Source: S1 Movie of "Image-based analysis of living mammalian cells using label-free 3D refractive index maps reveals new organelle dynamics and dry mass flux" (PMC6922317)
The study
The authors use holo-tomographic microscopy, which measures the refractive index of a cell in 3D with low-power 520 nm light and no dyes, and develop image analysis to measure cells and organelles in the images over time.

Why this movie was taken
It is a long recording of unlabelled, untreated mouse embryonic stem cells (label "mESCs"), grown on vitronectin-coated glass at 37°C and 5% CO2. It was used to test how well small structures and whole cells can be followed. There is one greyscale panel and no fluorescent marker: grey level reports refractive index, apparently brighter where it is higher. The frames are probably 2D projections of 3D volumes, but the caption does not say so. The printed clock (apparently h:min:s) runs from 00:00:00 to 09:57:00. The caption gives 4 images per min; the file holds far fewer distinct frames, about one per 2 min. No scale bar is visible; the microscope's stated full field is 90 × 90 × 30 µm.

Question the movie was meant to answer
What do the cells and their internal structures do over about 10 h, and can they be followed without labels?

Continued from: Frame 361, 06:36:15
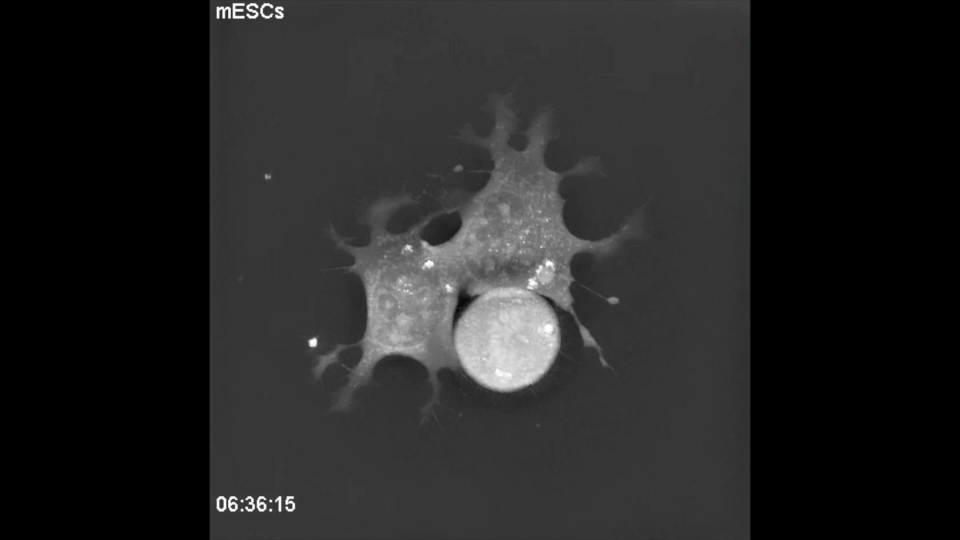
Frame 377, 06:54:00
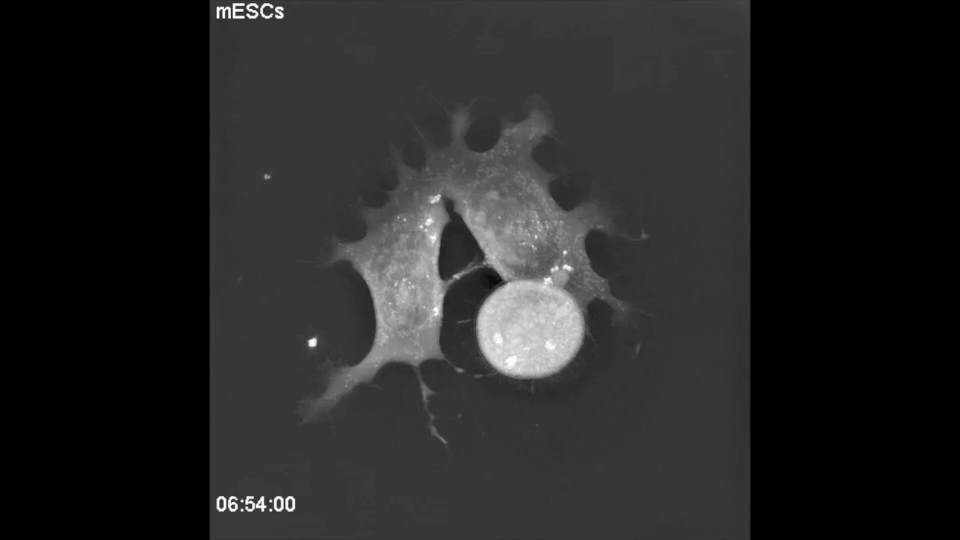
The daughters, still in interphase, move their shared contact rather than losing it. Lamellae from both meet beyond the old gap from about 06:45 and merge into a broad apposition by 06:54. Meanwhile their original contact gives way, narrowing after 06:48 to a bridge and then a thin strand. Contractile tension between anchored ends probably peels it apart: the outer daughter elongates, and the borders facing the gap become straighter and smoother. Its large droplet clusters line up along that border. The inner daughter's polarity proves transient, as its long leading end shortens and it spreads toward its sister instead. Clear oval nuclear boundaries, best seen around 06:45-06:50, strengthen the case for rebuilt envelopes.

The mitotic cell separates from the outer daughter, leaving fine fibres, but stays against the inner one. Its droplets redistribute into three patches by 06:48. Its rods are clearest and most radial at 06:48, then look shorter and less orderly but can still be made out at about 06:53; chromosomes tilting or shifting within the spindle could explain this. About 93 minutes after nuclear-rim loss it is slightly oval but has no separated chromosome sets or furrow, so mitosis remains prolonged.

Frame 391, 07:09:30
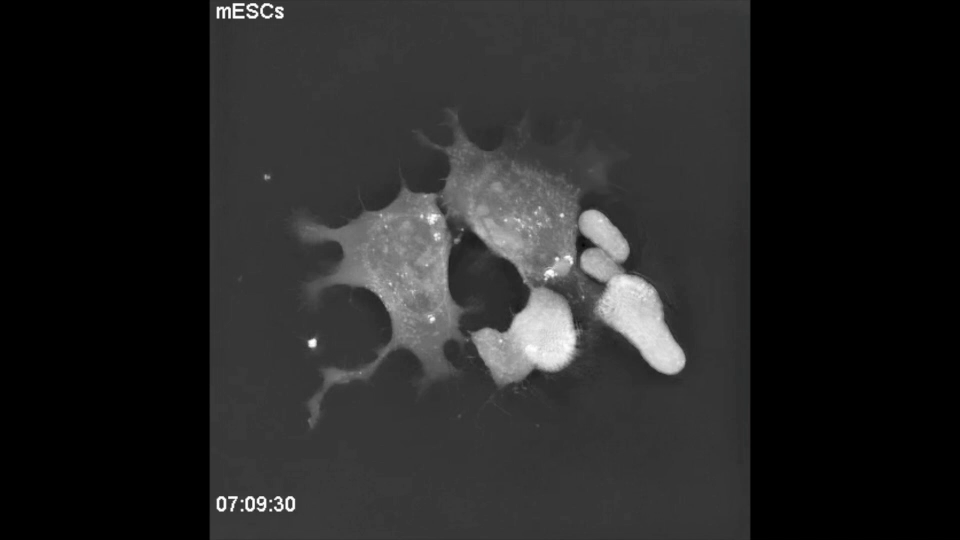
The prolonged mitosis ends, probably in a division along the viewing axis with one daughter above the other, so no furrow was seen. The cell still holds a round outline with rods radiating from its centre at 06:58:30. At 06:59:30 its outline deforms, and by 07:00:45 a broad dense ring, probably a chromosome set seen end-on, surrounds the droplets at its centre. This places anaphase near 06:59, about 98 minutes after nuclear-rim loss. Its footprint falls by about 40% between 06:58:30 and 07:02:45, as expected if half the cell moves above the other. A blurred mass then appears beside it by 07:07, and by 07:08:30 it is an elongated body with a smooth lobe on a narrow neck; the two lobes seen at 07:09:30 may be one folded process. This fits an upper daughter tipping onto the glass. Fragmentation or a cell drifting in remains possible. The earlier suggestion of a metaphase plate seen end-on gains support.

The attached daughter re-spreads quickly: a rounded lobe at 07:03:45 becomes a lamella by 07:07, as expected when cortical tension falls after mitosis.

The older daughters stay in interphase, but their broad contact recedes to a narrow apposition by 07:01:45 and their connecting strand shortens to a beaded stub. The inner one withdraws flank lamellae, although overlying material may hide part of its edge.

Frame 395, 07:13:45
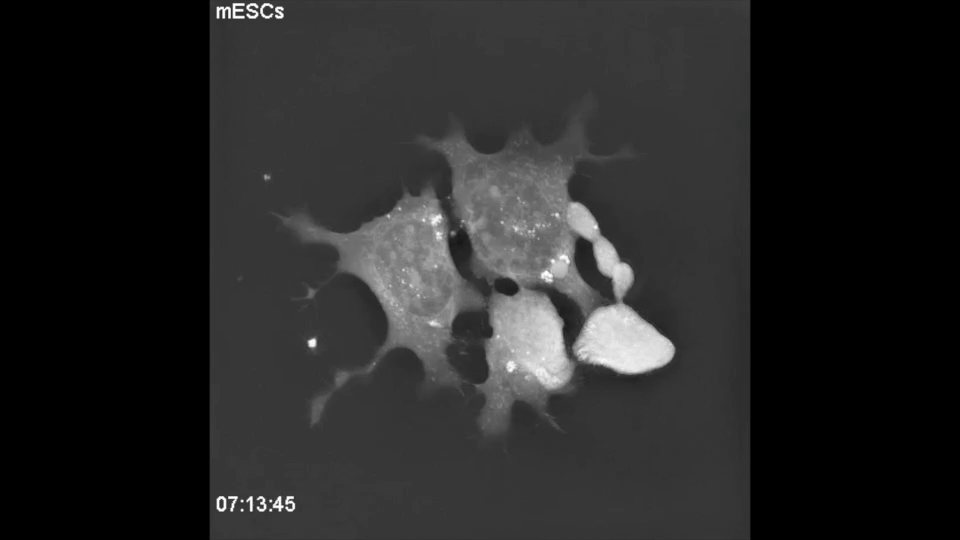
The presumed upper daughter pulls itself together while its two lobes prove to be parts of one continuous process. That process unfolds by 07:12, still joined to the body by a narrow neck, and is pinched into three beads by 07:13:45. Such pearling is expected when tension squeezes a thin membrane-bound tube where cortical support is weak. The elongated body shortens into a smooth, dense teardrop with no lamella yet; whether it is healthy remains uncertain, since dying cells can also form beaded extensions.

The attached daughter continues its post-mitotic spreading: arms grow from its base, its droplets become exposed in thinner cytoplasm, and a rounded lobe at 07:12, probably a bleb, is mostly drawn back by 07:13:45.

The older inner daughter broadens its lower margin against this cell, leaving a small hole, and extends an arm toward the teardrop-shaped cell. Protrusions from the surrounding cells thus shrink the central gap.

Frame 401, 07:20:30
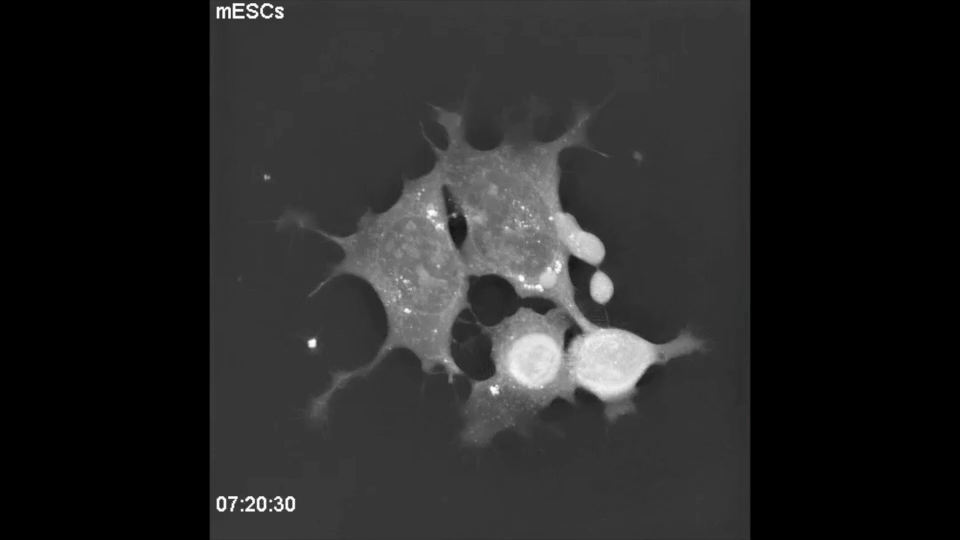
The presumed upper daughter now attaches and spreads, so death looks unlikely. Its tip sharpens by 07:16:15 and lengthens into an arm by 07:20:30, while a smaller lamella grows on another flank. The beaded process stays fluid: two beads merge by 07:16 and shorten into a thicker lobe. Meanwhile its neck to the cell thins to a faint thread, and the end bead hangs on by a narrow link. This material may be shed, but severing is not shown.

The attached daughter flattens around a dense, round centre that sharpens after 07:18, probably a compact, newly rebuilt nucleus under thick cytoplasm; overlying cell material could look similar. A ragged contact with fine fibres forms between the presumed sisters.

The older daughters rejoin at both ends of their cleft by 07:17, enclosing a slit. The inner one's arm reaches the newly attached cell by 07:16, then narrows as if under tension. The shrinking central gap I described reverses: its bridge to the attached daughter thins and breaks by 07:19:30.

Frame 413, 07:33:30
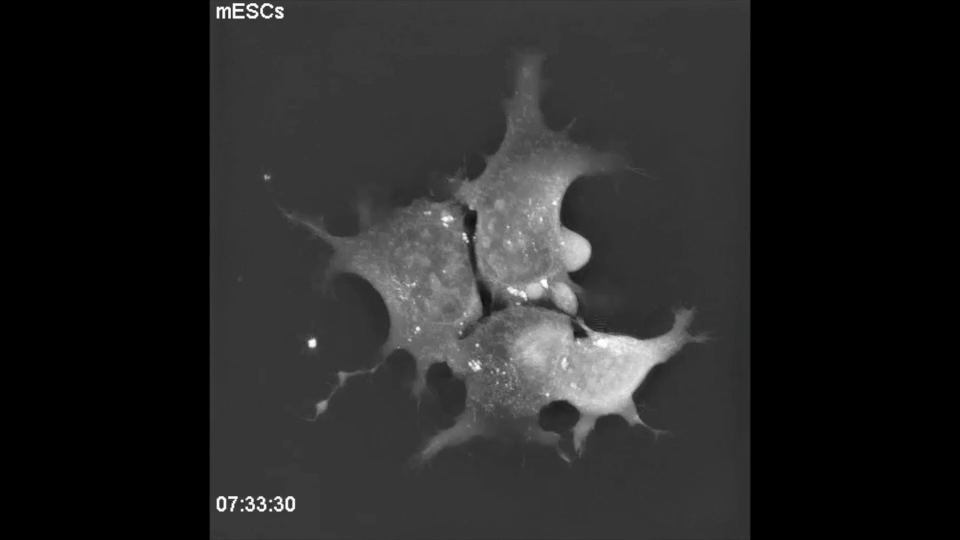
The presumed new sisters now spread together, which strengthens the case for a completed division. Their ragged gap closes at the upper part of their contact by 07:27, then the attached daughter's dense mound broadens, dims and loses its sharp edge by 07:33:30, as its puncta disperse through thinning cytoplasm. That edge was therefore probably the steep side of a rounded cell body rather than a nuclear boundary, as I had suggested. The upper daughter flattens into an angular, several-armed cell. Their border becomes hard to trace, but overlap or tight contact explains this without fusion.

The beaded process has probably been shed: its end bead is free by 07:22:30 and lodges against the older inner daughter by 07:27, while the thicker lobe rounds up on that cell's flank. Engulfment is not shown.

The inner daughter polarises away from the new cells, extending a long arm as its link to the upper daughter thins to a strand. Its cleft with its sister reopens at the lower end, while the attached daughter advances and nearly closes the central gap.

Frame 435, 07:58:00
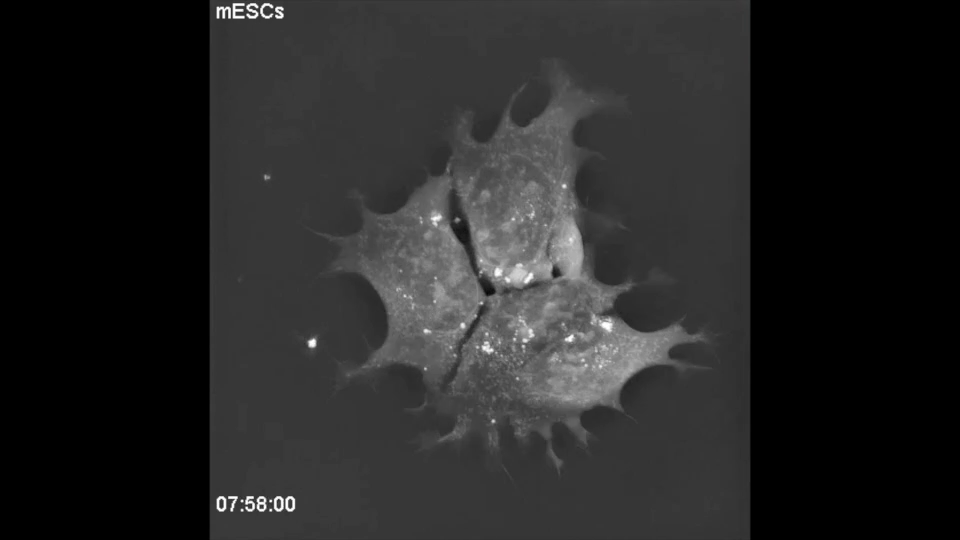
The two newest daughters flatten into interphase form, and the group gathers into a compact island. The attached daughter's mound fades by 07:46 and the upper daughter's dense body dims more slowly, as cytoplasm probably spreads into a thinner layer. Mottled dense patches emerge in both, perhaps nucleoli in rebuilt nuclei, but overlap hides their boundaries. The gap along their free edge closes by 07:38, and short tapered protrusions then form along that margin.

The lobe I treated as shed material is active: it sprouts a spike by 07:38, extends a tapered arm and lies elongated along the inner daughter's flank by 07:58. It is probably a fragment retaining actomyosin and adhesions, or is still linked to a cell. The lower bead loses its separate outline by 07:53; engulfment, fusion and overlap remain possible.

The older inner daughter's long arm gives way to several protrusions, so its polarity was again transient. A cleft opens between the outer and attached daughters from 07:38, while the central gap shrinks to a small three-way corner between straight, closely apposed borders. The cells are crowding together without fully sealing.

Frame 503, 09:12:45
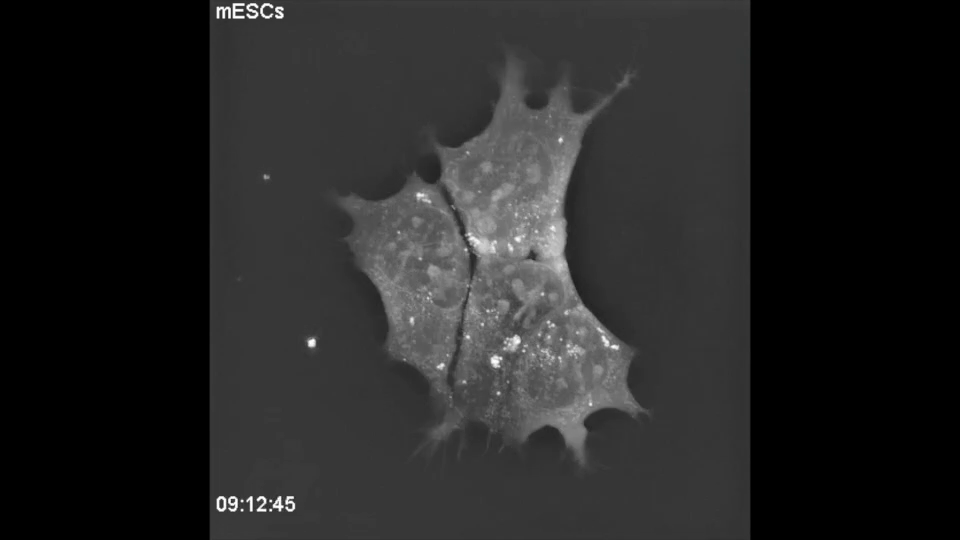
The newest sisters have settled into interphase, and their two separate nuclei settle the question of the hidden division: it produced two cells, as a mitosis along the viewing axis should. The attached daughter's nucleus emerges by 08:10 and its sister's rounded nuclear boundary by 08:23, as overlying cytoplasm thins. Dense patches inside resolve into rounded and branching bodies, probably growing or merging nucleoli with some clustered heterochromatin. Fine puncta and droplets concentrate between the nuclei.

The island also organises its margin. The attached daughter's flank arms thin into strands by 08:10, one leaving a distal bulb; the notch beside its sister closes by 08:23. From 08:35 a smooth inward arc spans several cells, probably reflecting actomyosin tension shared across their contacts, though cells pulling separately could look similar. Protrusions persist mainly at the outer corners.

The motile lobe loses its clear border with the inner daughter by 08:47, so tight apposition, overlap or fusion remain possible. The outer daughter withdraws its arms after 09:00, still separated by a narrow cleft.

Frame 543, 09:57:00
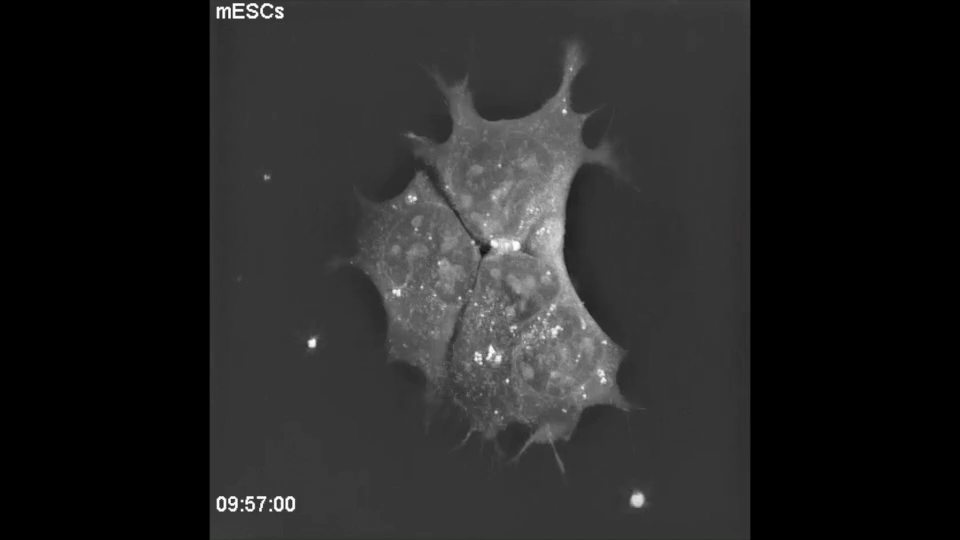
The four-cell island stays in interphase, and one of its nuclei turns. In the newest sister farther from the three-way corner, a prominent nucleolus swings from one side of the nucleus round to the other as a second one follows, so the nucleus rotates in plane by roughly 90-120° between 09:13 and 09:57, about 2-3° per minute. The fine puncta stay clustered toward the other sister meanwhile, so the nucleus turns within the cytoplasm and the cell does not rotate as a whole. Microtubule motors or cortical actomyosin flow could drive this; nothing here reports either. The adjoining sister's nucleus turns only about 20-30°, in the opposite sense. Its branched nuclear bodies thicken into a broader mass from about 09:30, probably as nucleoli merge, though this turn contributes to the change of shape.

The free edge keeps remodelling. The inner daughter draws its short protrusions into two long arms with a smooth, inward-curved margin between them by 09:42. One of the newest sisters fills in between its arms by 09:35, narrows this to a pad, then withdraws most of it. The multicellular arc persists, consistent with sustained tension.

The inner daughter's droplets pack into a short bar beside a small gap at the corner, so that contact is tight but not fully sealed. The motile lobe's rounded outline shows again from about 09:37, weakening the case for fusion.

Two founders have become four cells, without any cell visibly dying.

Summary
Two mouse ES cells balanced protrusion and adhesion on vitronectin against cortical contraction for about five hours, repeatedly remodelling their margins and contact without migrating far. Mitosis then overrode spreading. The lower cell had begun to compact from about 04:00, but the upper cell entered mitosis first: it contracted by 04:59, lost its nuclear rim by about 05:03 and rounded by 05:08; in other cells, Cdk1 and RhoA drive this change. It divided between 05:49 and 05:52, and its daughters re-spread within about 25 minutes. The lower cell rounded and lost its rim by 05:21 but stayed in mitosis until about 06:59. It then probably divided along the viewing axis, placing one daughter above the other; the upper one tipped onto the glass by 07:09 and attached by 07:20. As cytoplasm thinned, nuclei with probable nucleoli became visible in all four cells, the last by 08:23. The cells gathered into an interphase island whose free edge formed a smooth arc from 08:35, probably under actomyosin tension, and which persisted to 09:57, while one newest sister's nucleus rotated.

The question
The movie answers the question partly. Whole cells can be followed without labels: the frames at 00:00, 05:08, 06:16 and 09:57 trace two founders through rounding, division and spreading to four cells. Envelope loss, probable condensed chromosomes, returning nuclei and the turning of a nucleus are also readable. Individual puncta are harder to follow. Large droplet clusters persist for long periods, but fine puncta regroup between frames about a minute apart, and the apparent projection breaks their tracks. Organelle identity remains inferred from density and behaviour. The second division was not seen directly; it is inferred from the halved footprint near 07:02, the two bodies at 07:13 and the two later nuclei.

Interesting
1. The founders entered mitosis within about 20 minutes of each other, but one took about 46 minutes from rim loss to anaphase and the other about 98. Delayed spindle attachment, spindle tilt or light stress could explain this. The difference is fairly certain, its cause unknown. Test with labelled chromosomes and spindles, varied light dose and checkpoint inhibition.

2. The first daughters' bridge apparently came apart by 06:11, about 20 minutes after furrowing, whereas naive mouse ES cells are reported to keep tubulin bridges for about 8 h, against 1.5 h in HeLa cells (PMC7594744). Early spreading may have torn it. Confidence is low, because a thin link could remain. Test with tubulin and membrane labels, cytoplasmic photoactivation and softer or less adhesive substrates.

3. One newest sister's nucleus rotated roughly 90-120° in the last 45 minutes while puncta beside it stayed in place; the upper founder's nucleus had kept its orientation for over four hours. The rotation is fairly certain, its motor unknown. Nuclei of other mouse ES cells filmed in the same study also turn. Test with dynein, microtubule and myosin inhibitors and a labelled nuclear envelope.

4. The beaded process left a lobe that extended an arm by 07:58, perhaps an anucleate fragment with working actomyosin. Its motility is moderately certain; its independence is not. Test with mosaic membrane, DNA and actin labels, plus photobleaching to detect exchange with neighbouring cells.

